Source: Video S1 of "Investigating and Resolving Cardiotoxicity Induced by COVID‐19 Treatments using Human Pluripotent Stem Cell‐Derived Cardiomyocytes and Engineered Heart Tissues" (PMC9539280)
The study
The authors make cardiomyocytes from human pluripotent stem cells (H1 embryonic stem cells) with a chemically defined protocol (CHIR99021 at day 0, IWP2 from day 2 to day 5, insulin from day 7). They use these cells, and engineered heart tissues built from them, to assess how drugs considered for COVID-19 affect heart cells.

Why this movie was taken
It is part of the basic characterisation of the differentiated cells, before any drug testing. It shows a culture at day 12 of differentiation. No drug treatment or electrical stimulation is mentioned for it. The cells were purified in glucose-free, lactate-containing medium at days 11 to 13; whether this field was filmed before, during or after that step is not stated. The view is a single greyscale transmitted-light field (it looks like phase contrast), with no fluorescent marker, labels, clock or scale bar. The file has 80 frames of 640 by 480 pixels; frame interval, magnification and temperature are not given.

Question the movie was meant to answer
What mechanical behaviour, if any, do the differentiated cells show without stimulation, and how is it distributed over the field and in time?

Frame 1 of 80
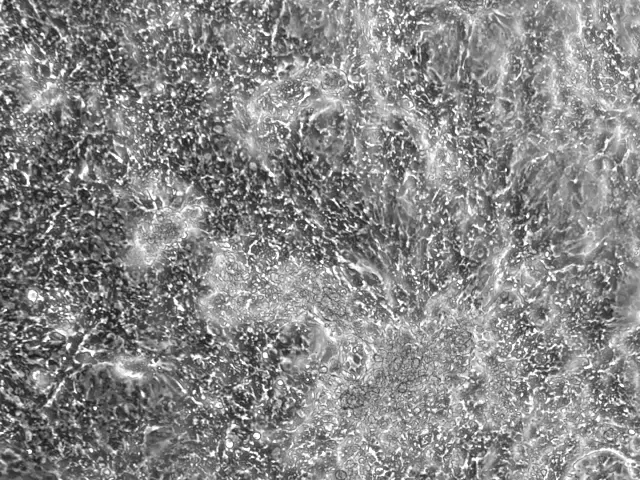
The culture is a confluent, uneven sheet of cells 12 days after H1 stem cells were pushed toward mesoderm by Wnt activation (CHIR99021) and then toward heart fate by Wnt inhibition (IWP2). In comparable cultures, young cardiomyocytes fire without a pacemaker electrode: weak inward-rectifier potassium current leaves the resting potential unstable, and HCN current and calcium cycling through the sarcoplasmic reticulum drive it to threshold. Calcium entry then triggers further calcium release, sarcomeres shorten, and gap junctions pass the excitation to neighbours. The movie asks whether these cells contract unprompted, and whether they do so as one coupled sheet, as separate islands, or not at all.

For now, the cells are packed almost without gaps, so contacts for electrical and mechanical coupling are plausible. The sheet is not uniform: dense granular regions, probably multilayered and myocyte-rich, sit among paler patches of tightly packed, cobblestone-like cells and smoother areas crossed by aligned strands, which could be stretched myocytes or non-myocytes. A few bright round cells are probably loosely attached or dying. Identity cannot be settled without a marker, and one still frame cannot show whether the tissue is relaxed or mid-contraction; displacement in later frames must decide that.

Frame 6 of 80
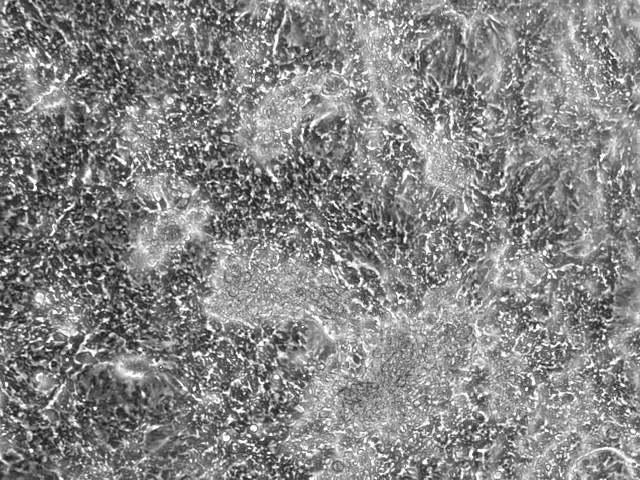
The sheet is contracting without any stated stimulus: on average the tissue loses about 4% of its area over these frames, as expected when calcium switches on actin–myosin force in the myocytes. The shortening is not simultaneous. The central cobblestone patch shrinks first, the upper-right patch shortens fastest near frame 3, and the upper arc and left edge near frame 4. The round cells at the left edge are carried inward mainly between frames 2 and 4, then nearly stop, while others below the central patch shift up and slightly left. Opposed directions mean internal strain, not stage drift.

The patches resolve into cell outlines in the same order: the central one by frame 2, the upper-right patch about a frame later, the upper arc by frame 5. Their surfaces probably tilt or thicken as the tissue around them shortens. Spreading activation would produce this sequence, but each region could also be pulled or squeezed as its neighbour shortens. Whether the patches contract themselves, and whether the movement repeats, remain open.

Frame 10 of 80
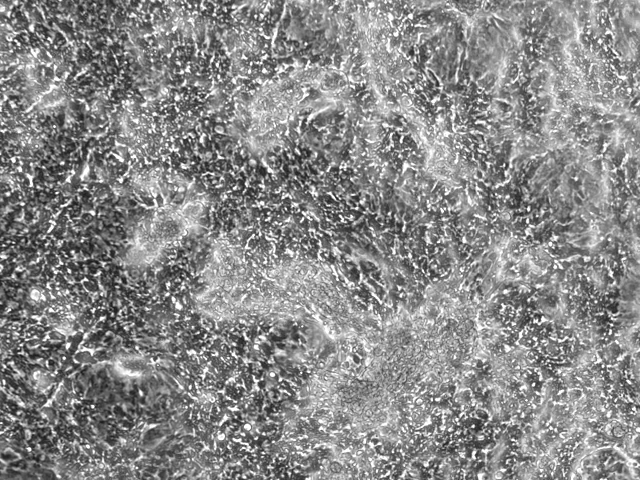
The left edge and middle of the sheet now appear to be re-lengthening, probably as calcium is pumped back into the sarcoplasmic reticulum, cross-bridges detach and stretched tissue recoils. The round cells at the left edge, earlier carried inward, move steadily back outward. The central cobblestone patch and nearby regions lose some of the crisp outlines they had gained, so both position and shape are reversing, which makes lasting cell migration unlikely.

The recoil is not simultaneous. Tissue toward the upper left is only now shortening, fastest near frame 7, after the middle has begun to lengthen, so the sheet passes through the beat region by region. Round cells below the central patch keep moving left while cells on the right side climb steadily upward and slightly right. The tissue between them is stretched sideways, either because it has relaxed or because myocytes toward the margins are still pulling. One out-and-back movement supports a beat; rhythm needs another cycle.

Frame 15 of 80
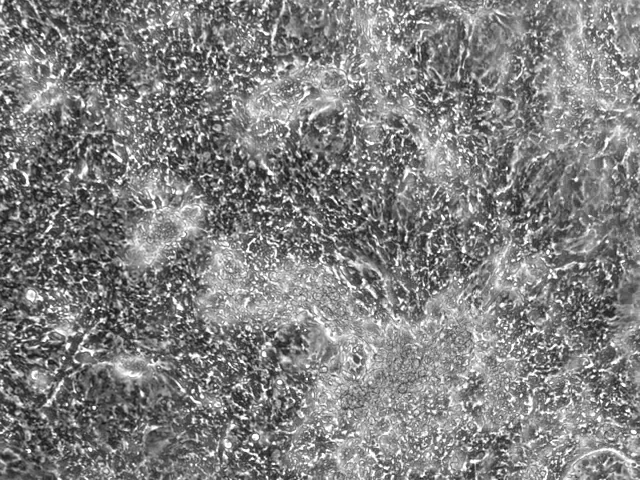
A new pull is starting in the tissue below and to the right of the notch between the cobblestone patches. This tissue reaches its greatest area near frame 13 and by frame 15 is shortening fast, probably as its myocytes release calcium again. Round cells on its left swing right and down, tissue on its right stops climbing around frame 12 and then moves down and left, and the two sides rapidly approach each other. The early part of that approach may be recoil, but the local loss of area favours active shortening.

The rest of the sheet is at another stage. The left-edge round cells complete their outward return by frames 13–14, so tissue there has re-lengthened before being pulled again. Cells above the notch are drawn out toward it, probably stretched by the shortening tissue below. The patch right of the notch regains clear cell outlines near frame 14 while the central one stays blurred. A local start is therefore visible, though motion cannot say whether excitation also begins there.

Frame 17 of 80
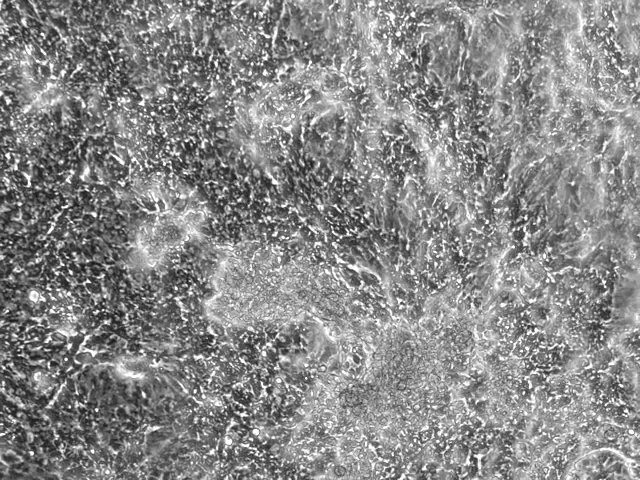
The second contraction is spreading from the tissue below and right of the notch into the central cobblestone patch, which shortens fastest around frame 16. It shifts right and regains crisp outlines by about frame 17, as it did in the first beat, so that change belongs to the cycle and probably reflects tilt, thickening or focal displacement of shortening tissue. Round cells below it begin to rise.

The surroundings are drawn toward this region. The left-edge round cells creep inward and the upper and outer parts of the right side keep moving left and down, as expected if calcium-activated myosin is pulling in the middle; simple recoil would not return the left edge to its inward path. At the lower right, tissue that had been moving left is already turning back, so the earliest region is ahead of the others. The same stage recurs about 15 frames after the first beat, which suggests spontaneous repetition, although one interval cannot establish regularity. Conduction and mechanical drag would both give this staggered pattern.

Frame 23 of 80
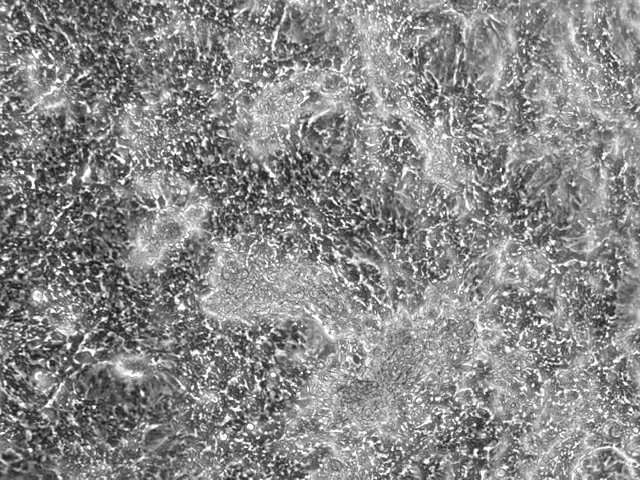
The second contraction reaches the upper and left parts of the sheet, then the recoil begins. The upper-right patch shortens fastest near frame 18, the upper arc and left edge near frame 19, and the upper-left tissue near frame 21. This repeats the order of the first beat. The left-edge round cells finish their inward stroke by frame 20 and are already returning from frame 21, so they hold only briefly at the turn; by frame 23 about a third of the stroke has been undone, probably as calcium is removed and cross-bridges let go.

Cells below the central patch keep climbing and drift left, while the right side stops converging and moves up and, at its lower part, right. The tissue between them is stretched sideways again. The upper-right patch and then the upper arc resolve into cell outlines, each close to the time it shortens; a refocus would hardly reproduce this order. Above the notch, streaked cells become a rounder mesh by frame 19 as that tissue loses area, so the rounding more likely marks its own shortening than falling tension. Electrically coupled myocytes are a likely cause, but mechanical anchoring remains possible.

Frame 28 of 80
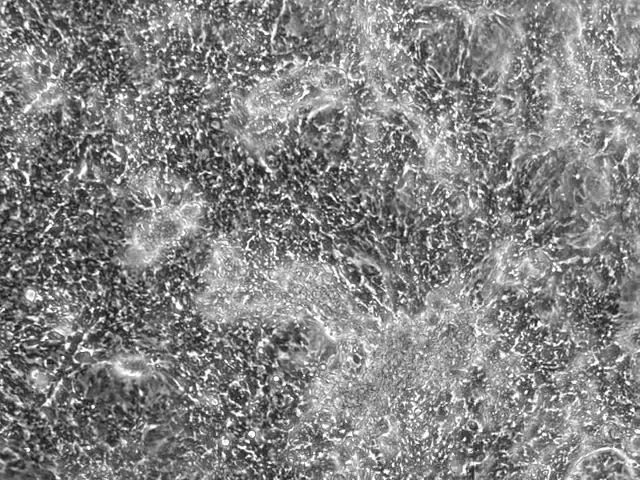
The sheet is completing its second recoil, and the tissue below and right of the notch is about to start a third pull. The left-edge round cells continue outward to their limit near frame 28, as expected when myocytes clear calcium and cross-bridges let go. The right-side smooth area climbs until about frames 26–27, then begins to sink. It made the same turn near frames 12–13, so a second part of the sheet repeats at about 14–15 frames. That strengthens the case for one shared, spontaneous rhythm, probably through gap-junction coupling.

Cells below the central patch swing right and down again, and those above the notch gradually lengthen toward it while the left edge is still outward. Tissue there is regaining area, so this fits passive lengthening better than early local force. The central patch loses its crisp outlines near frame 25 and the upper-right patch and upper arc follow by frame 27, so the patches blur as well as sharpen in a set sequence.

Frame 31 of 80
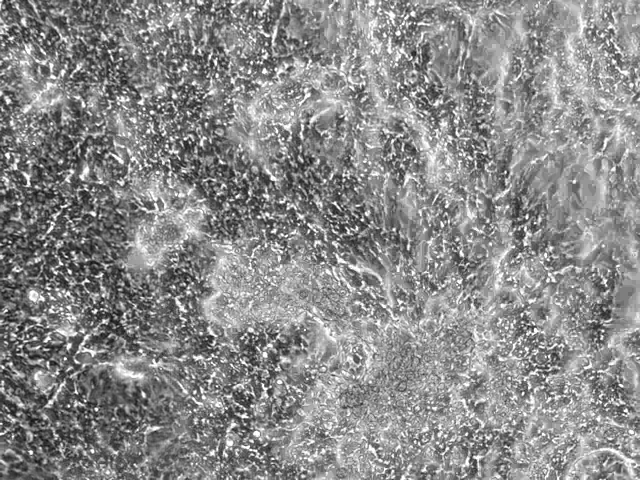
The sheet has entered a third contraction. Tissue below and right of the notch shortens fastest near frame 29, and the central patch follows near frame 31, when it again sharpens into cell outlines. The shortening is therefore moving up and to the left from its earliest site. Third onset follows second by about 14–15 frames, which makes a regular, self-paced rhythm the best reading, probably set by spontaneous depolarisation and calcium cycling in the myocytes.

The outer right side moves down and left, having turned only a frame or so before the left edge, where the round cells creep inward from about frame 30. Round cells below the central patch drift right and down until about frame 30, then start to rise. Such a sequence would arise if excitation passed through gap junctions, but early force may also take up slack in compliant tissue. In spontaneously beating sheets of human stem-cell-derived cardiomyocytes, the order of contraction did not always follow that of excitation (PMC7511828), so the earliest-shortening site need not be the pacemaker.

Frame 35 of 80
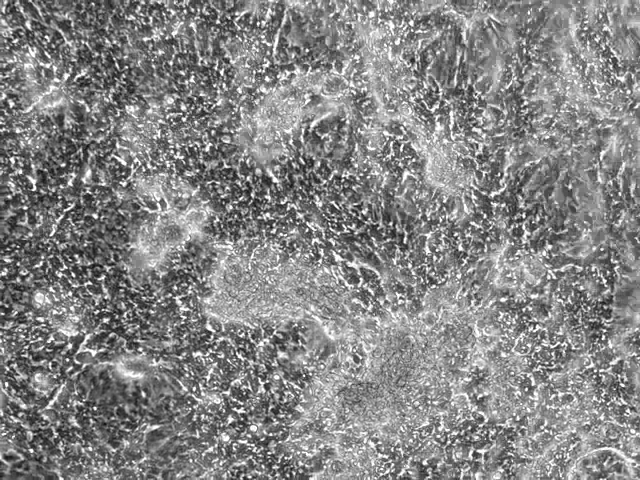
The third contraction sweeps over the upper and left parts of the sheet, and the tissue as a whole is near its smallest area by frame 35. The upper-right patch shortens fastest near frame 32, then the left edge and upper arc near frames 33–34. The left-edge round cells make most of their inward stroke between frames 32 and 34 and are turning back by frame 35. Tissue around the upper-right patch stops moving down at frame 33 and edges up, about a frame before the left edge turns. The lower tissue right of the notch had its smallest area near frame 32, so the beat is ending there while it is still building elsewhere.

Cells below the central patch rise and drift left. Streaked cells above the notch become a rounder mesh by frame 33, as their own tissue shortens. The upper-right patch and then the upper arc resolve into cell outlines after the central one. This third repeat strengthens the case for a stable route of activation or anchoring; the patches probably tilt or thicken as shortening reaches them.

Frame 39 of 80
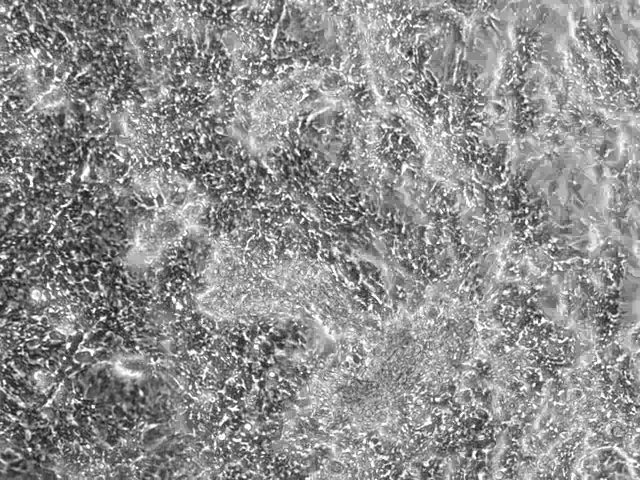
Most of the sheet is recoiling from its third contraction, while the upper-left tissue is only now shortening, fastest near frame 36. The left-edge round cells ease outward steadily from frame 36, about 15 frames after their second recoil began, as myocytes probably return calcium to the sarcoplasmic reticulum and cross-bridges let go. The right side climbs, with a smaller drift to the right, over the same frames. The release therefore repeats on the same schedule as the pull, so relaxation is also part of a regular spontaneous cycle.

Round cells below the central patch keep moving left and slightly up while the lower right side moves away, so the tissue between them is stretched sideways for a third time. Above the notch, the rounder mesh slowly lengthens again as that tissue regains area. The smooth right-side area abruptly loses detail at frame 39, but blocky compression explains this better than thinning or damage, and it also makes the central patch's softer outlines weak evidence of tilt.

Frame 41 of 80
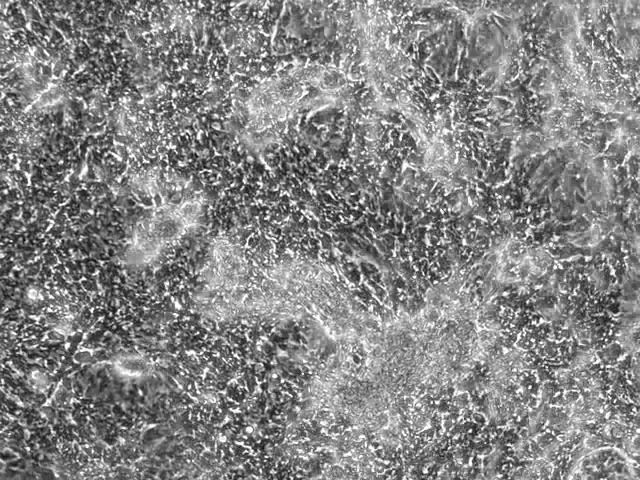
The sheet is late in its third recoil, and its lower middle has turned, so relaxation is probably giving way to a fourth pull. The left-edge round cells keep moving outward at a steady pace, as expected if their myocytes are still shedding calcium and re-lengthening. The smooth area at the right still climbs and drifts slightly right, but slows by frame 41. It turned near frames 12–13 and 26–27, so this slowing suits the same rhythm of 14–15 frames, although no reversal is visible yet.

Round cells below the central patch stop moving left and shift right and down, ending the one-sided stretch. Tissue below and right of the notch is close to its greatest area, so this turn may begin as recoil rather than new force. Cells above the notch show little further change over these two frames.

The smooth area regains its fibrous texture, supporting compression rather than damage as the cause of its lost detail.

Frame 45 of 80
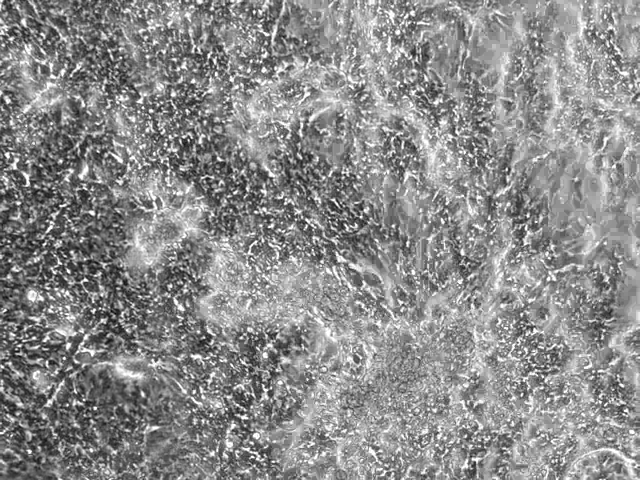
The fourth pull has begun in the tissue below and right of the notch, which shortens fastest near frame 44 as calcium-activated myosin probably tightens it again. The patch right of the notch regains its cell outlines at the same time, while the central patch is still blurred. Tissue on the outer right, whose climb was slowing, reverses and moves down and slightly left, clearest from frame 43 onward. This onset comes about 15 frames after the previous one, so the spacing has held over several cycles.

The left-edge round cells reach their outward limit at frame 43 and only creep inward by frame 45, a turn one or two frames later than on the right. They are probably being drawn by the pull elsewhere, before their own surroundings shorten. Round cells below the central patch travel right and down toward the shortening tissue, and cells above the notch are drawn into their sharpest streaks, most simply because the tissue below is stretching them.

Smooth right-hand tissue loses and regains texture through compression, so that is not a tissue response.

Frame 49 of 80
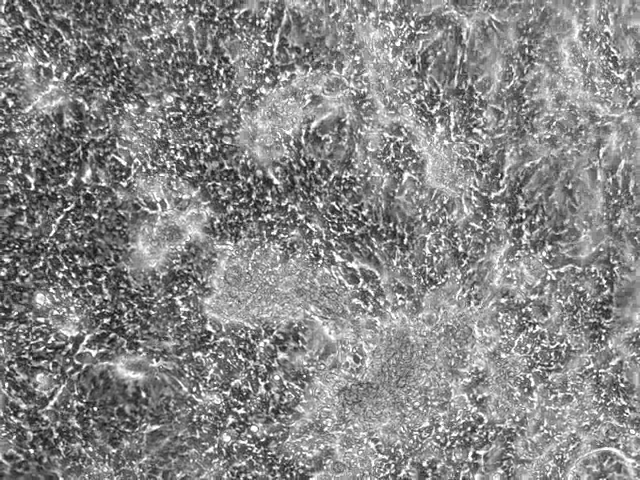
The fourth contraction spreads through the central patch near frame 46, the upper-right patch near frame 47 and the upper arc and left edge near frame 48. At the left, shortening myocytes, or the pull of their neighbours, draw the round cells inward: the creep quickens at frame 47, is fastest into frame 48 and is nearly complete by frame 49. This stroke comes about 15 frames after the third, within a frame of earlier intervals, so the spontaneous rhythm is close to regular.

The outer right side is nearly spent by frames 47–49. Its turns run only about one or two frames ahead of the left, whereas shortening below and right of the notch runs about four frames ahead of shortening at the left. The lead therefore belongs mainly to that lower tissue, not to the whole right side. Round cells below the central patch rise and drift slightly left. The central patch resolves into cell outlines first, then the upper-right patch and the upper arc, matching the order of shortening. Activation passing from cell to cell would explain this; movement alone cannot exclude anchoring.

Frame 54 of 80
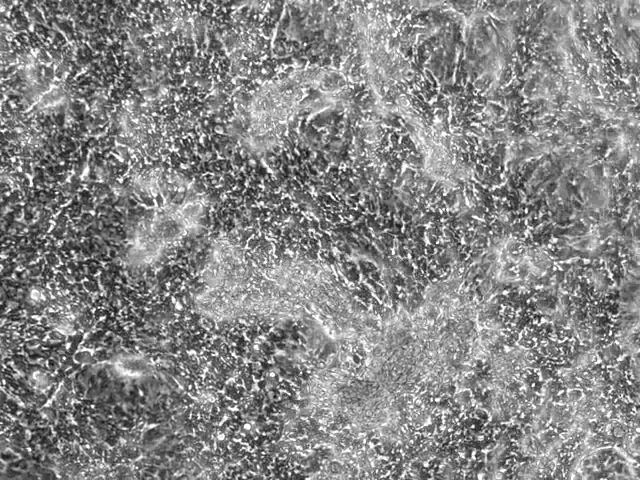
The fourth contraction is giving way to recoil, probably as myocytes return calcium to the sarcoplasmic reticulum and cross-bridges detach. The upper-left tissue is the last to shorten, fastest near frame 50, about six frames after the tissue below and right of the notch began this beat. The left-edge round cells are already returning by frame 50 and have covered more than half of their outward path by frame 54, while the right side climbs over the same frames. This release follows the previous one by about 15 frames.

Cells below the central patch keep moving left and slightly up, and the upper arc also rises. Above the notch, the rounder mesh slowly lengthens as that tissue regains area. The central patch loses its crisp outlines by frame 54 while the upper arc, which resolved later, still keeps them.

Four pulls and releases without an obvious extra or dropped beat argue for one dominant pacemaker rhythm shared through coupled myocytes. Its rate cannot be given without the frame interval, and motion still cannot locate the pacemaker.

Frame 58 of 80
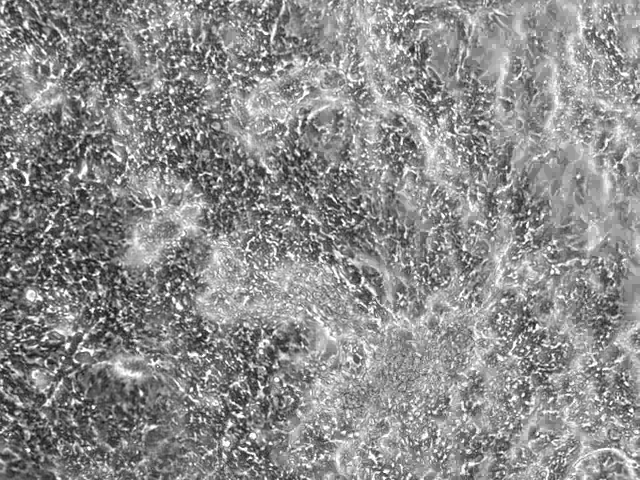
The sheet is finishing its fourth recoil, and the tissue below and right of the notch is starting a fifth pull. The left-edge round cells slide outward, mostly between frames 55 and 57, and then stop, as expected when myocytes there have cleared calcium and stretched tissue springs back. The smooth area on the right climbs until frame 57 and barely falls by frame 58, close to the phase of its earlier turns. The right edge and lower right, however, are already moving down and left, so the downward stroke has begun there first. This keeps the rhythm at roughly 14–15 frames.

Round cells below the central patch have reversed from leftward to right and down, ending the sideways stretch. The patch right of the notch regains cell outlines near frame 58, ahead of the central one, as at earlier beat starts. Cells above the notch are drawn out toward it while the left is outward, most simply by the pull from below. Smooth right-hand tissue loses detail at frame 58 partly through compression, so tilt cannot be judged there.

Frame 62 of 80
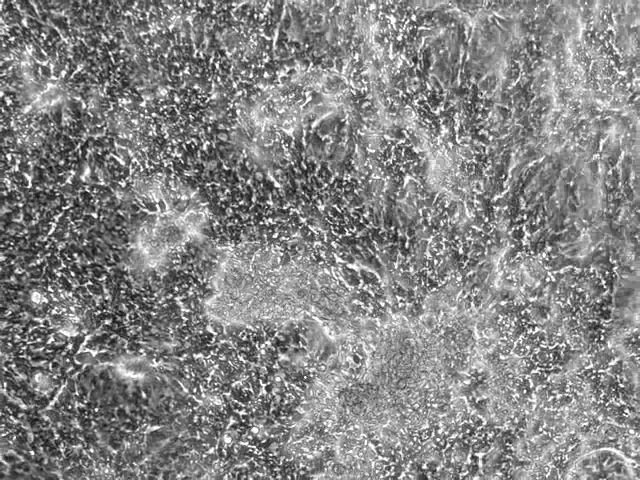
The sheet has entered its fifth contraction. Tissue below and right of the notch shortens fastest near frame 59, the central patch near frame 60 and the upper-right patch near frame 62, so the pull again spreads from that lower site, probably as calcium-activated myosin engages in turn. The left-edge round cells creep inward from about frame 59 and move faster by frame 62, about 14–15 frames after the same stage of the fourth stroke. The cycle remains close to regular, with no obvious extra or missed beat, which favours one dominant spontaneous pacemaker driving coupled myocytes.

The outer right side travels steadily down and left, but turned only a frame or two before the left edge. Earlier activation or slack being taken up would both explain that small offset. Round cells below the central patch turn upward from frame 60. The central patch sharpens into cell outlines at frame 61 and the upper-right patch by frame 62. Returning texture at the right is mainly compression clearing.

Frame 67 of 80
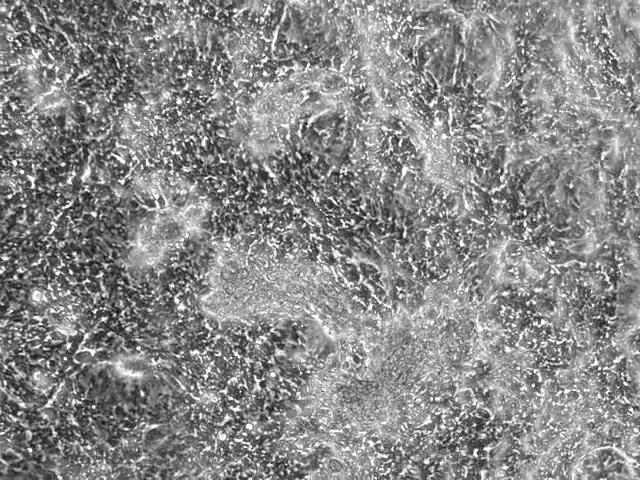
The fifth contraction reaches the upper and left parts of the sheet and then passes its peak. The upper arc and left edge shorten fastest near frame 63 and the upper-left tissue near frame 65, when the sheet as a whole has its smallest area. The left-edge round cells reach their inward limit at frames 63–64 and start back from frame 65, covering about a third of the return by frame 67, probably as calcium is pumped back into the sarcoplasmic reticulum and cross-bridges detach.

Round cells below the central patch move left and slightly up while the lower right moves right and up, so the lower middle, the first tissue to shorten, is also the first to lengthen sideways. Above the notch, the rounder mesh formed during local shortening slowly draws out again. The upper arc resolves into cell outlines, last of the patches as before. This fifth repeat shows that contraction is spatially stereotyped from beat to beat. Shared excitation through gap junctions probably sets the timing, but fixed anchoring could shape the pattern too.

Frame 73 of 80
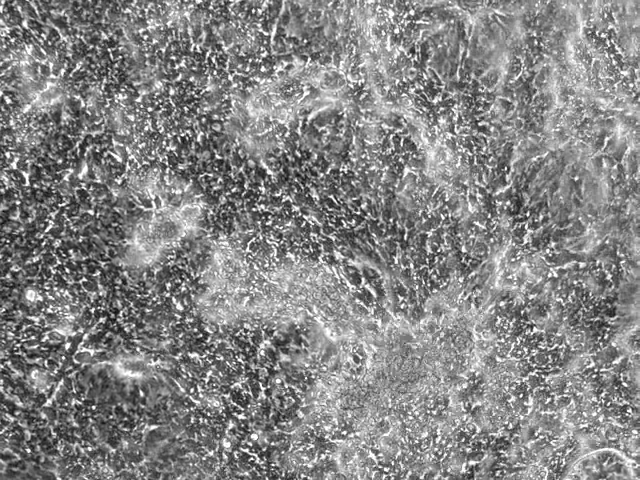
The sheet completes its fifth recoil, and by frame 73 a sixth pull has begun in the tissue below and right of the notch, which is shortening at its fastest. The left-edge round cells continue outward and settle near frame 72, about 15 frames after the same point of the previous recoil, as expected once their myocytes have cleared calcium. Release stays as regular as contraction.

Round cells below the central patch turn from left to right and down from about frame 70, and the lower right side moves toward them. The right edge and upper-right patch climb less far than in earlier cycles, then turn down by frames 71–73, so their downward stroke is under way; a smaller recoil with unchanged timing suggests a local mechanical change rather than a change of rhythm. Cells above the notch are drawn out toward it, most simply by the pull from below.

The central patch loses its outlines near frame 69, while the patch right of the notch regains its own by frame 73. That contrast argues against a refocus of the whole field and fits shortening that reaches the two patches at different times.

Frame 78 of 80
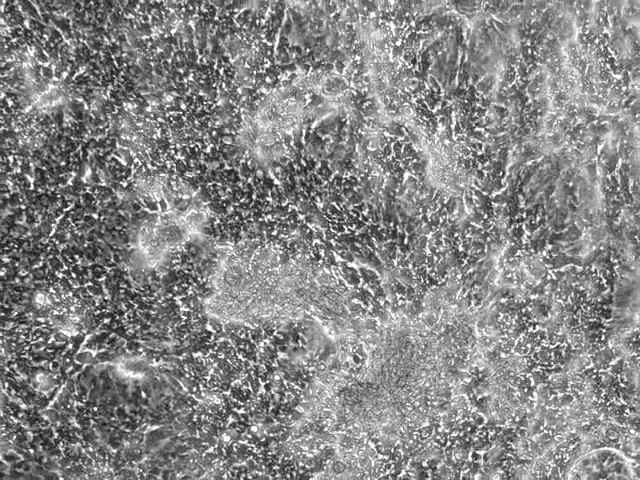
The sixth contraction spreads across the sheet, as calcium-activated myosin probably shortens the myocytes region by region. The central patch shortens fastest near frame 75, the upper-right patch near frame 76 and the upper arc and left edge near frame 77. The left-edge round cells creep inward from about frame 74, move fastest between frames 76 and 77 and are close to their inward limit by frame 78, about 14–15 frames after their fifth stroke. Six strokes with no obvious extra or missed beat, in a culture with no stated stimulus, are best explained by one dominant spontaneous pacemaker rhythm.

Nearby tissue is drawn inward with the left edge, while the right margin ends further left and slightly down, so both sides again converge. Round cells below the central patch rise.

The central patch sharpens near frame 75, the upper-right patch by frame 76 and the upper arc, still incompletely, toward frame 78. This repeated order shows a coordinated beat that travels through the sheet; gap-junction conduction and mechanical coupling remain inseparable without a calcium or voltage signal.

